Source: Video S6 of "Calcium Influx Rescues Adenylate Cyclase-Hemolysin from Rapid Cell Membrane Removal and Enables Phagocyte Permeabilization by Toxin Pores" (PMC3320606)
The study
The authors add fluorescently labelled versions of CyaA, a bacterial toxin that binds the CD11b/CD18 receptor and forms pores in the cell membrane, to cultured phagocytes, and follow where the protein goes and how it affects the cells.

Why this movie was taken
It shows CyaA-ΔAC, a toxin version lacking the adenylate cyclase enzyme domain, on living J774A.1 mouse macrophages treated with two metabolic inhibitors, 2-deoxy-D-glucose (2DG, 10 mM, blocks glycolysis) and sodium azide (0.01%). A companion movie shows the same protein without the inhibitors. Green is Alexa Fluor 488 attached to CyaA-ΔAC (5 µg/ml, 37°C); nothing else is labelled. Single panel, fluorescence microscope, 60× oil objective. The printed clock runs from 3.6 to 20.0 min, counted as minutes of incubation with the toxin; 20 frames, so about 0.9 min apart if evenly spaced. The label at the bottom left names the treatment. No scale bar is given.

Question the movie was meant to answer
Where is the labelled toxin found on or in the cells over time when the cells are treated with 2DG and azide?

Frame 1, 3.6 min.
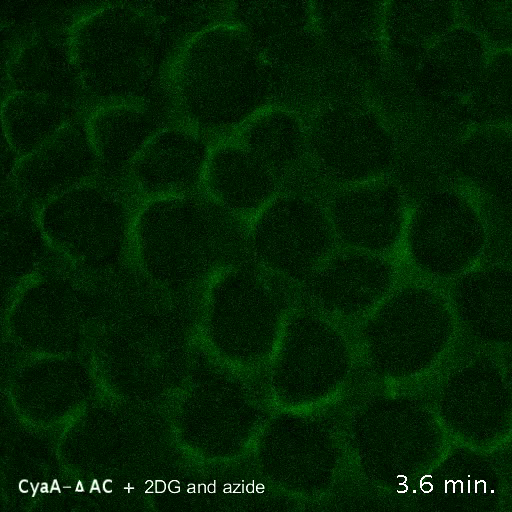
These are J774A.1 mouse macrophages, phagocytes that carry the CD11b/CD18 integrin (complement receptor 3) and constantly take in plasma membrane by endocytosis. From other work, CyaA binds this integrin, inserts into the bilayer through its hydrophobic segments and forms small cation-selective pores that let potassium leak out. CyaA-ΔAC keeps full pore-forming activity but cannot make cAMP, and it also fails to let calcium into J774A.1 cells (PMC2869314). That matters because calcium entry slows the uptake of inserted toxin (PMC5666347), so this version lacks one brake on its own removal. Binding and insertion should need little cellular energy, whereas pinching off vesicles and moving them inward uses ATP, GTP and cytoskeletal work. 2DG blocks glycolysis and azide blocks cytochrome oxidase, so together they should drain ATP. The experiment asks whether toxin can still leave the surface under those conditions.

At 3.6 min the macrophages are in an early binding stage. Labelled toxin outlines many of them in faint, incomplete rims, strongest along some edges and where neighbours meet, where two membranes probably add their signal. The diffuse signal between cells is probably unbound toxin in the medium plus out-of-focus membrane. The cell interiors are darker than this surrounding medium, with no clear labelled vesicles, so the toxin has not detectably entered. The cells are rounded but intact enough to exclude it.

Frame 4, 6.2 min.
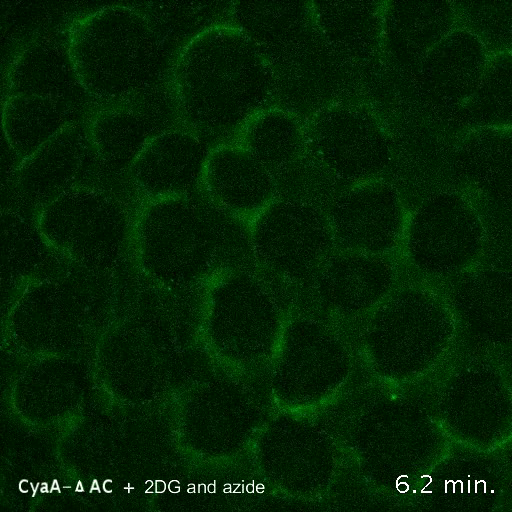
Toxin stays on the macrophage surface, and its distribution there is becoming less even. By 6.2 min several rims are a little crisper and more complete, as expected if CyaA-ΔAC keeps binding CD11b/CD18 and inserting, although a small focus shift could also sharpen them. Fine dots now stud the edges of a few cells, and one brighter spot, visible since about 4.5 min, stays at the margin between two neighbours.

These dots may be shallow pits that cannot pinch off, toxin-receptor clusters, labelled membrane folds or protein aggregates stuck to the surface. Earlier work speaks against simple clustering as the whole answer: on J774A.1 cells without inhibitors, CyaA-ΔAC stayed diffuse on the surface and formed no membrane patches, unlike toxin versions that let calcium in (PMC2869314). Stalled pits are plausible, because coated pits that cannot use GTP normally can assemble yet fail to bud (PMC3561337), and GTP should fall with ATP. This resolution cannot separate the possibilities. The interiors remain dark, with no dots clearly moving inward, which fits an energy block on uptake but is still early to judge. The cells also still exclude the label, so their membranes have not grossly ruptured.

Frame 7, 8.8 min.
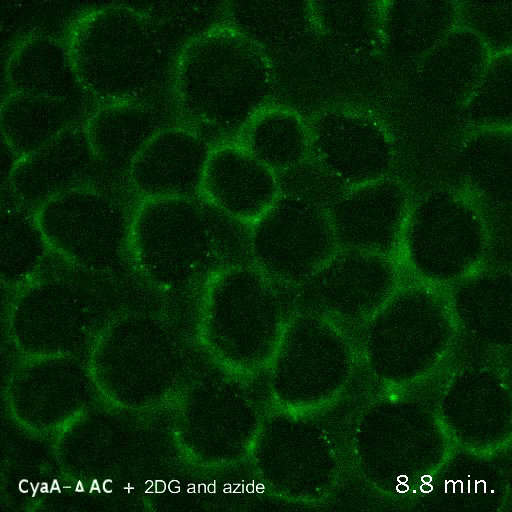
The macrophages are still gathering toxin at their surface, and more of it now sits in small dots. Dots that studded only a few cells at 6.2 min become more numerous by 7.9 min and persist at 8.8 min along the margins of several more cells. This gradual spread on the cell edges fits bound toxin and CD11b/CD18 collecting in shallow pits, folds or patches, though aggregates landing from the medium remain possible.

The rims also look fuller and brighter, but most of that gain comes abruptly after 7.9 min, together with the spaces between cells and the old bright spot, which had just dimmed. A focus shift therefore probably explains much of it, on top of continued binding.

The dots stay at or just beside the cell edge, and the interiors remain dark. Toxin can apparently bind and gather at the surface in inhibitor-treated cells, while clear delivery into the cell has not begun. Shallow uptake just beneath the membrane cannot be excluded.

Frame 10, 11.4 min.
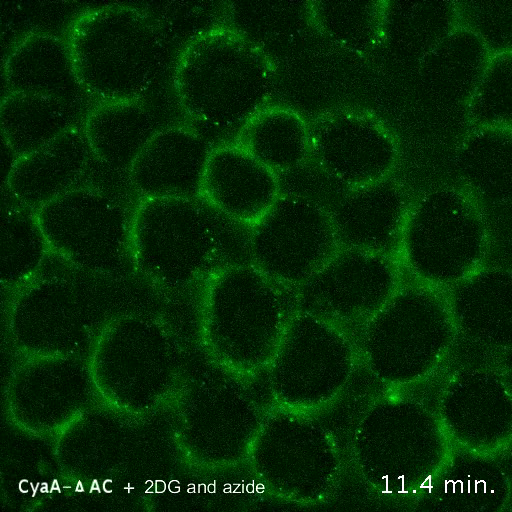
The macrophages keep concentrating toxin into discrete surface patches. From 8.8 to 11.4 min the dots grow brighter and more numerous along many margins, while the smooth rims change much less, so focus alone does not easily explain it. One strong patch emerges between a small round cell and its neighbour by 10.5 min and is brighter at 11.4 min. CyaA-ΔAC bound to CD11b/CD18 is probably diffusing and being trapped in clusters, folds or stalled pits, with new binding adding to them. Arriving aggregates could contribute.

Most dots still hug the inner edge of the rim. One cell now shows a dot well inside its dark profile. It could be a first endocytic vesicle, if some ATP remains, or a patch on membrane above or below the focal plane; a single dot cannot decide. The inhibitors therefore do not prevent clustering, but bulk delivery inward is still not evident. The interiors also continue to exclude diffuse label, so there is no sign of gross rupture.

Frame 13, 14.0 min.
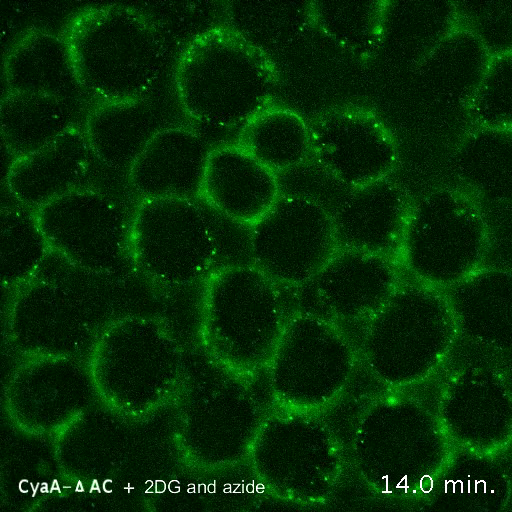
The macrophages continue to sort bound toxin into patches, and a few cells now carry label slightly deeper than their rim. Beside the small round cell, its neighbour's single strong patch is joined by a second at 12.3 min and becomes an uneven group by 13.1 min. At 14.0 min a larger, dimmer blob bulges into that neighbour's dark profile. This could be a membrane fold, a stalled invagination, or slow uptake powered by leftover ATP. The cell with the lone interior dot now has several near its upper margin, so a local group of patches or shallow vesicles fits better than one deeply delivered vesicle.

Clustering differs between cells: the small round cell and the one touching it keep bright, smooth rims with few dots. Toxin binding alone therefore does not produce clusters, and aggregates settling from the medium explain this pattern less well. Receptor mobility, membrane folding or residual energy probably differ. Most label remains peripheral, and the centres still show no substantial vesicle accumulation.

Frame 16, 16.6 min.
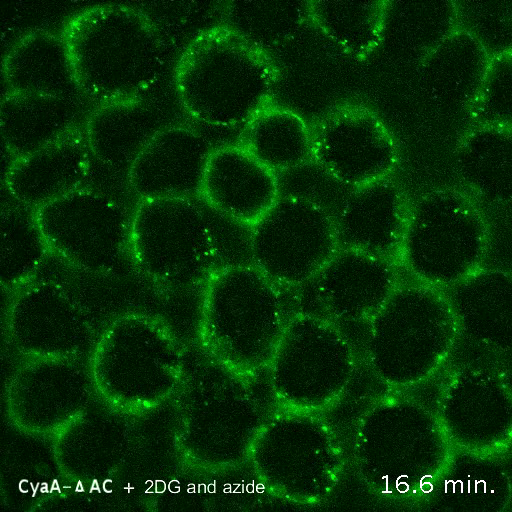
The macrophages keep gathering toxin into larger peripheral patches without sending it in bulk toward their centres. One cell develops a bright patch along its lower margin at 14.8 min, which is stronger at 15.7 min and still there at 16.6 min. Such persistence suggests CyaA-ΔAC and CD11b/CD18 being trapped in stable clusters, folds or stalled pits. At 16.6 min a wedge of label also pushes inward from this cell's side. It appears abruptly, so it is probably an infolded membrane or a local shape change rather than a vesicle.

In a few cells, including one at the lower edge of the group, dots lie slightly inside the rim, so limited uptake using residual ATP remains possible. The dots near another cell's upper margin form a tighter group but go no deeper. The deeper blob noted beside the small round cell is no longer distinct, which weakens the case for its progressive uptake. That small cell and its partner keep smooth rims, so clustering still differs between cells.

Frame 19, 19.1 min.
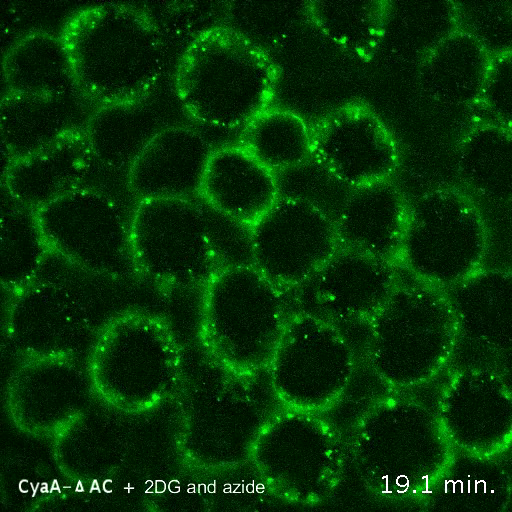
The macrophages continue to gather toxin into coarser peripheral patches, while their centres stay nearly free of label. On the large cell above the small round one, a row of dots along the shared side at 17.4 min gives way to a strong patch by 18.3 min, brighter at 19.1 min. Farther down, a loose group of about five dots between neighbours is reduced to two or three larger ones. Both changes fit folds, stalled pits or shallow vesicles crowding together or merging as more CyaA-ΔAC binds, although some dots may simply leave the focal plane.

The inward wedge noted at 16.6 min does not vanish at once. At 17.4 and 18.3 min its place holds a ragged group of dots that still juts inward beside a dark gap in the rim, and only by 19.1 min is the outline nearly round again. A labelled membrane fold relaxing over a few minutes explains this best, because the label retreats to the periphery instead of moving deeper. The small round cell and its partner keep mainly smooth rims; the partner shows only a faint dot or two. Blobs just inside other rims still allow limited residual uptake, but the inhibited cells show no bulk delivery inward.

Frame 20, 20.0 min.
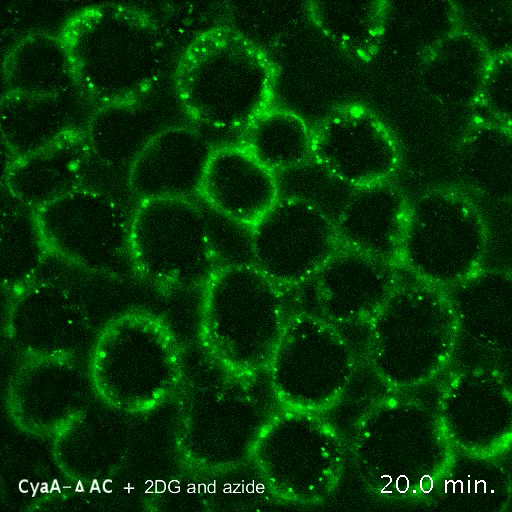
The macrophages end the movie with toxin still concentrated in the cell periphery, and its patches are still growing and rearranging. On the round cell that has kept a bright lower-margin patch since 14.8 min, the string of small dots along the side facing its neighbour gives way to fewer, larger spots, while that patch persists. The strong patch on the large cell above the small round one stays bright and joins a longer band running toward the junction. On the dotted neighbour of the small round cell, label at the upper margin sharpens into one of the brightest patches in the field. This fits folds, stalled pits or shallow compartments merging or filling, though focus could contribute.

A few dots lie inside the rims, but the centres remain dark, without a growing vesicle pool. About 95% of dots lie in roughly the outer quarter of the cell radius, and the mean signal at the centres has not risen since 8.8 min. In the untreated companion movie, about a third of dots lie deeper by 20 min, and most cells have bright vesicles in the inner half of their profile. The comparison supports the inhibitors holding toxin near the surface, although it is one field of each and limited uptake remains possible here. The cells still exclude diffuse label, so they show no gross rupture.

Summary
CyaA-ΔAC binds J774A.1 macrophages, which carry CD11b/CD18. From other work it inserts and forms pores but does not let calcium in (PMC2869314). Binding should need little energy, whereas forming and moving endocytic vesicles should need much more, and 2DG plus azide should deplete ATP.

At 3.6 min toxin marked faint, incomplete rims around dark interiors. Small dots appeared on a few cell edges by 6.2 min and on more by 8.8 min, while the rims filled in, although a focus shift probably exaggerated that gain. From 11.4 to 16.6 min dots brightened and multiplied, mostly along the rim's inner edge. An inward wedge of label at 16.6 min broke into dots that still jutted inward at 18.3 min and had largely retreated by 19.1 min, so it was probably a membrane fold. From 17.4 to 20.0 min some dot rows gave way to fewer, larger patches, and several patches kept brightening. At 20.0 min several cells had broad, dotted peripheral bands, but their centres remained dark and excluded diffuse label, so none had grossly ruptured.

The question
In treated cells, toxin is found mainly at the surface and in the immediate periphery: first as faint rims (3.6 min), then as rims with dots (8.8 min), then as brighter rims with coarser patches (14.0 to 20.0 min). About 95% of dots stay in roughly the outer quarter of the cell radius, and the centres do not brighten.

The untreated companion movie looks different. Dots also start at the edge, but about a third lie deeper by 20 min, and 10 of 14 cells have vesicles in the inner half of their profile, against 1 of 19 treated cells with even a single dot there. This supports the inhibitors blocking inward delivery. It also makes it less likely that the nucleus alone keeps the treated centres dark, although focal plane may differ. The answer remains partial: the movie cannot place every peripheral dot outside or inside the membrane, and it does not measure ATP.

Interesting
1. Neighbouring cells gather toxin into dots differently. At 14.0 to 16.6 min the small round cell and its partner have mainly smooth rims, while many nearby cells are studded. The contrast narrows by 20.0 min, and bright rims can hide dots, so confidence in the difference is moderate and in its cause low: CD11b/CD18 level or activation, membrane folding or residual ATP. Staining the integrin and using an ATP sensor in the same cells would test this.

2. Dots form and coarsen despite the inhibitors. Earlier work found CyaA-ΔAC diffuse on J774A.1 cells, without the membrane patches formed by calcium-conducting toxin (PMC2869314). Stalled pits or folds may therefore explain the dots better than simple receptor clusters, but that work used less toxin, no inhibitors and fixed cells. Confidence in the coarsening is moderate, in the cause low. Imaging a clathrin marker with fast z-stacks would help.

3. Broad dotted bands form in some cells, notably the large one above the small round cell at 16.6 and 20.0 min. They could be shallow endosomes, stalled pits or folded membrane seen obliquely. Confidence in the bands is high, in any identity low. Quenching surface Alexa 488 with an impermeant quencher or antibody, with a membrane dye and endosome marker, would distinguish these.

